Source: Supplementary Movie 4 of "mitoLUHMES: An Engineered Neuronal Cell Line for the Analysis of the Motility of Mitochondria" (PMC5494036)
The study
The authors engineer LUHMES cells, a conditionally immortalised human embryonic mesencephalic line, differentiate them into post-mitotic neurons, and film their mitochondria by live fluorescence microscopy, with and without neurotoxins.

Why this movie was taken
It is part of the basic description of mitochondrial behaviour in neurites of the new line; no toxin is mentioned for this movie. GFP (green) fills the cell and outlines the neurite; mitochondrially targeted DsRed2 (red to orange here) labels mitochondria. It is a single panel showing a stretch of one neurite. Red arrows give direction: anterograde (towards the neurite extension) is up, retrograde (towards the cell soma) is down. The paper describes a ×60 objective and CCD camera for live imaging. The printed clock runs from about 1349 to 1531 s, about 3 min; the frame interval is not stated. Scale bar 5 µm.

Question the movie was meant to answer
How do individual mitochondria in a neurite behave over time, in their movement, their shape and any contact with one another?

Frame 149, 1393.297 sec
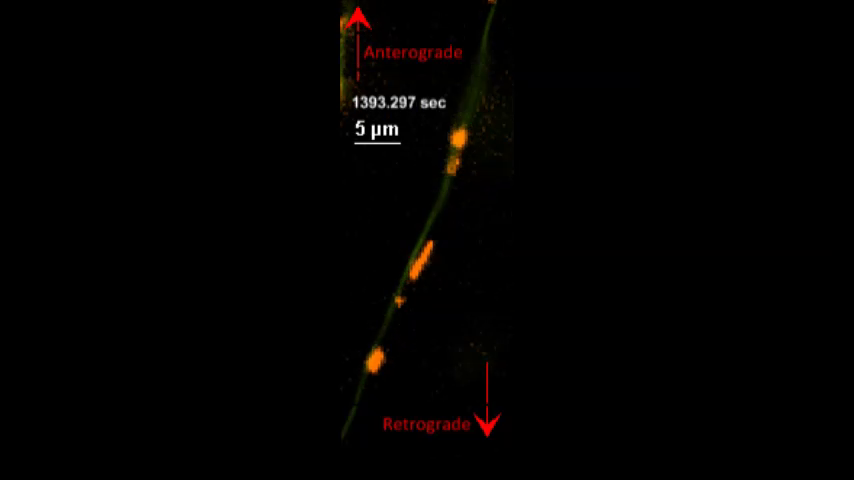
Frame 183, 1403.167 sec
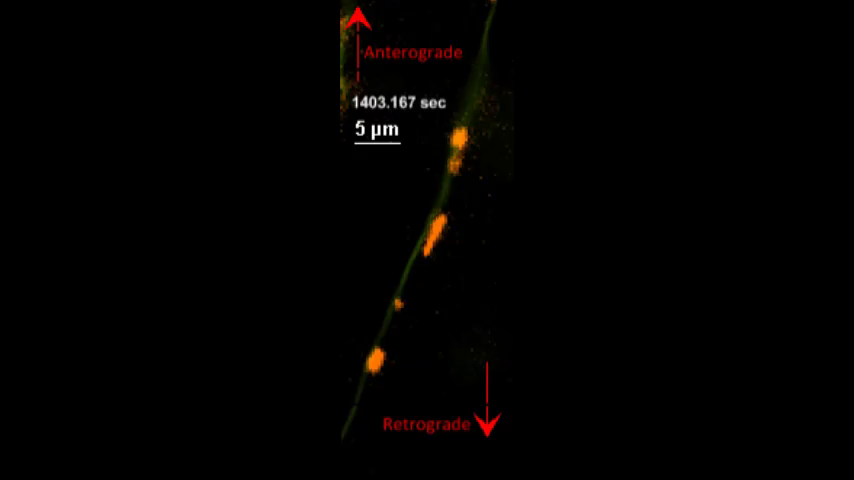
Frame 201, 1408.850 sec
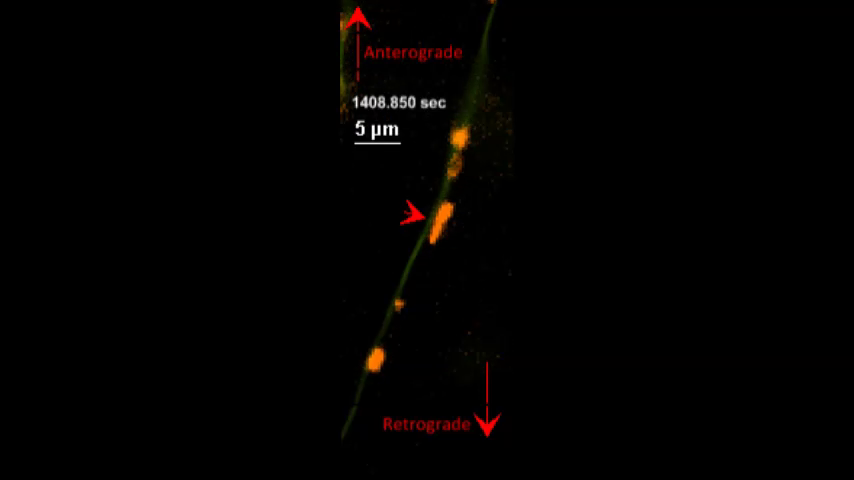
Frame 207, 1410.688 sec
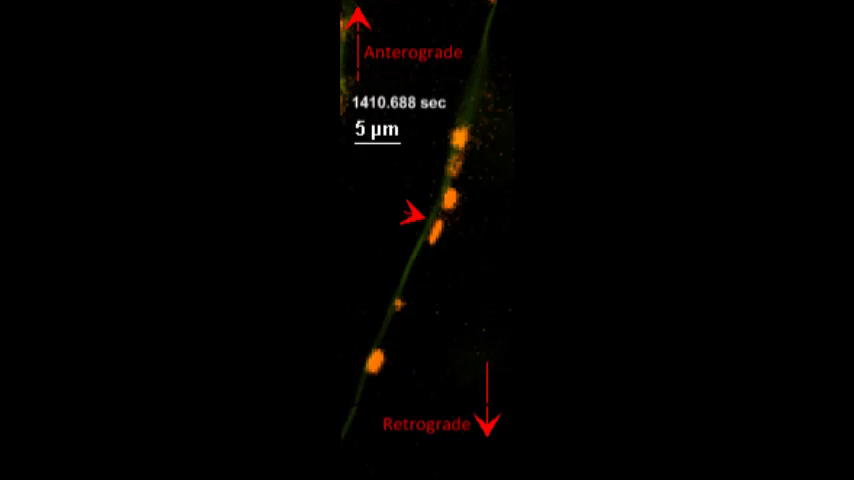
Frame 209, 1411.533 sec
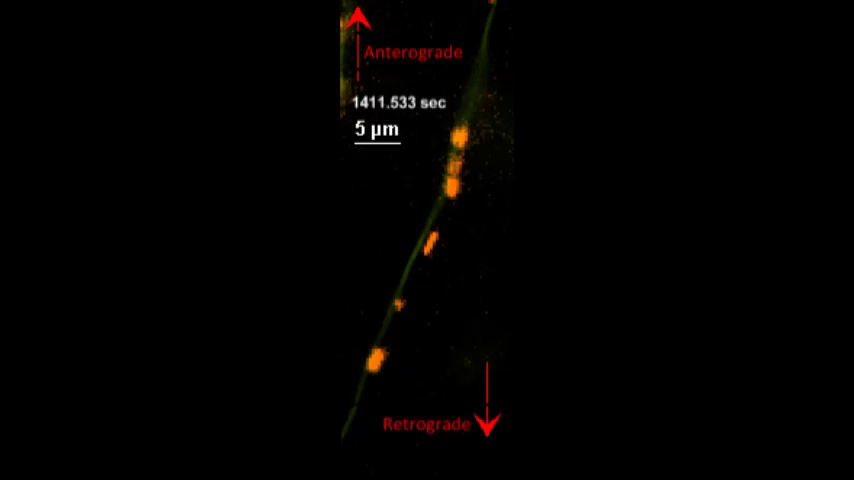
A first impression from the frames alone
The rod is towed about 2.4 µm, released, returns to its old site, waits, then runs retrogradely by itself. Seen: the joint body has a stout leading part and a thin trailing part at 1403-1409 s. The two part by about 1410 s, and the rod springs back 2.4 µm by 1413 s, close to where it lay before the tow. It then rests for more than 20 s before running somaward from about 1436 s. Inference: return to the same place suggests an elastic anchor that survived the tow, plus a separate later release that let retrograde transport start. Towing requires a mechanical link between two mitochondria that then breaks without either visibly changing size. A short dynein burst, or brief fusion followed by fission, could also explain the return.

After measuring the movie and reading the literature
Passing mitochondrion drags a neighbour, which later returns
In one event in a human neuron's neurite, a travelling mitochondrion slides past a parked one, drags it about 2.4 micrometres and parts from it; the parked one waits about a second, returns to within 0.1 to 0.2 micrometres of its old spot, and about 22 seconds later runs off towards the cell body.

What could not be tested comes first: these films cannot show whether the two mitochondria fused, because both are saturated, nor what powered the return, because nothing was inhibited. What follows is one event in one neurite, with one smaller companion.

A parked, slender mitochondrion is visited by a larger one travelling outwards. The clock and scale give one image per 0.8-1.0 s and 9.2 px/µm; the field does not drift.

The sequence is real. After contact at 1393.3 s the traveller slides along the rod for nine seconds while the rod stays put. Only when the pair is stretched to about the sum of their lengths does the rod move, 2.4 µm in three seconds. That timing suggests a link near the traveller's tail and the rod's front (inference). The pair stalls about five seconds and parts. The rod returns to within 0.1-0.2 µm of its place, rests about 22 s and runs somaward. Its length is unchanged.

The elastic anchor is weaker. A stretched spring should pull back when the link breaks, yet the rod is still between the first visible gap (1409.79 s) and the next image (1410.69 s). The return is uneven (1.5, 0.4, 0.9 µm/s), at speeds the rod later reaches alone. Against my reading, a free-onset exponential fits slightly better than constant speed (0.20 v 0.30 µm²), though it starts after the split. Three images cannot settle it, and a thin unseen link that broke later would rescue recoil.

Counts keep the claim narrow. In this movie 2 of 7 encounters show tow and return; the second, 1.0 µm, waits at least 3.5 s, returns, then wanders off again. One neighbour ended displaced the opposite way. In Movie 6, 0 of 8 encounters leave a lasting shift, while parked mitochondria hop unaided over about 1.7 µm. In Movie 3 one makes an excursion and returns with no passer seen. Return to a favoured place is not specific to towing.

Best reading: transient adhesion or kiss-and-run fusion drags a weakly docked mitochondrion, which goes back under its own motors, perhaps to a preferred site. The later departure looks like a separate transport event.

The authors titled this movie fusion, fission and reversal, put an arrowhead at this split and proposed kiss-and-run or motor exchange. The nearest paper opened, PMC4705540, establishes transient fusion between moving and stationary axonal mitochondria in Drosophila. What is left as new is the drag, the lag and the precise return, seen clearly once: a new case of a known kind. Faster imaging with photoactivation of one partner would decide.

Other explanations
1) Elastic anchor recoil (first reader), about 25%. For: precise return, largest step first, free-onset exponential SS 0.20 v 0.30. Against: no motion for at least 0.9 s after a visible gap, poor fit with onset tied to the split (SS 0.96), longer lag in the second case. A thin undetected link breaking later could rescue it.
2) Fusion then fission as the link (the authors' reading), about 40%, v adhesion without fusion about 40%; either return mechanism is compatible. For fusion: continuous joint body, legend. Against: none decisive; size unchanged, and saturation leaves exchange untestable.
3) No link: an independent anterograde run timed by chance, about 15%. For: parked mitochondria hop unaided (range about 1.7 µm, single steps up to 0.7 µm in Movie 6) and most encounters show no tow. Against: onset at end-to-end extension, matched motion and shared stall.
4) Drift or bulk neurite strain, under 5%. Against: drift 0.25 px or less; distal mitochondrion fixed. Puncta shift about 3 px the opposite way at 1401 s, unexplained. GFP is probably a static overlay (inferred from the Methods for the quantified films), so strain has no direct test.
5) Identity swap or splice, under 5%. Against: lengths and thickness stay distinct; the clock is continuous.

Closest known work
Nearest paper opened: PMC4705540 (passages). Drosophila axons, mito-GFP; 27 of 35 fusion/fission events were between moving and stationary mitochondria; combined fusion-fission ('kiss-and-run') was supported by recovery after bleaching. Same: a moving mitochondrion transiently joins a stationary one and leaves. Differs: size change was required; the passages read report no towing or return. Left as new: one dragged-and-returned rod with a lag, and one smaller case.
PMC2771091 (Liu 2009, kiss-and-run, H9c2): could not be opened, known only through PMC4705540; it may describe pulling, which is unchecked.
Not opened, abstracts only: PMC3359327 (paired fusion-fission, HeLa/MEF), PMC8216566 (model of exchange between stationary and motile pools), PMC6579510 (motional states of axonal mitochondria), PMC4930613 (DISC1/syntaphilin anchoring).
Searches for elastic return or nanotunnel pulling returned no described tow-and-return of an axonal mitochondrion; title/abstract searching is a weak test.

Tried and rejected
Rejected as explanations: stage drift, splicing or irregular clock, wrong scale. Abandoned: matrix exchange by brightness (saturated); neurite strain from GFP (probably static overlay). Recoil v constant-speed fits cannot decide on three samples. Encounter count added: 2 of 7 here, 0 of 8 in Movie 6, which counts against towing being usual. First kymograph script ran out of memory after Movie 3; Movies 6 and 2 were redone.

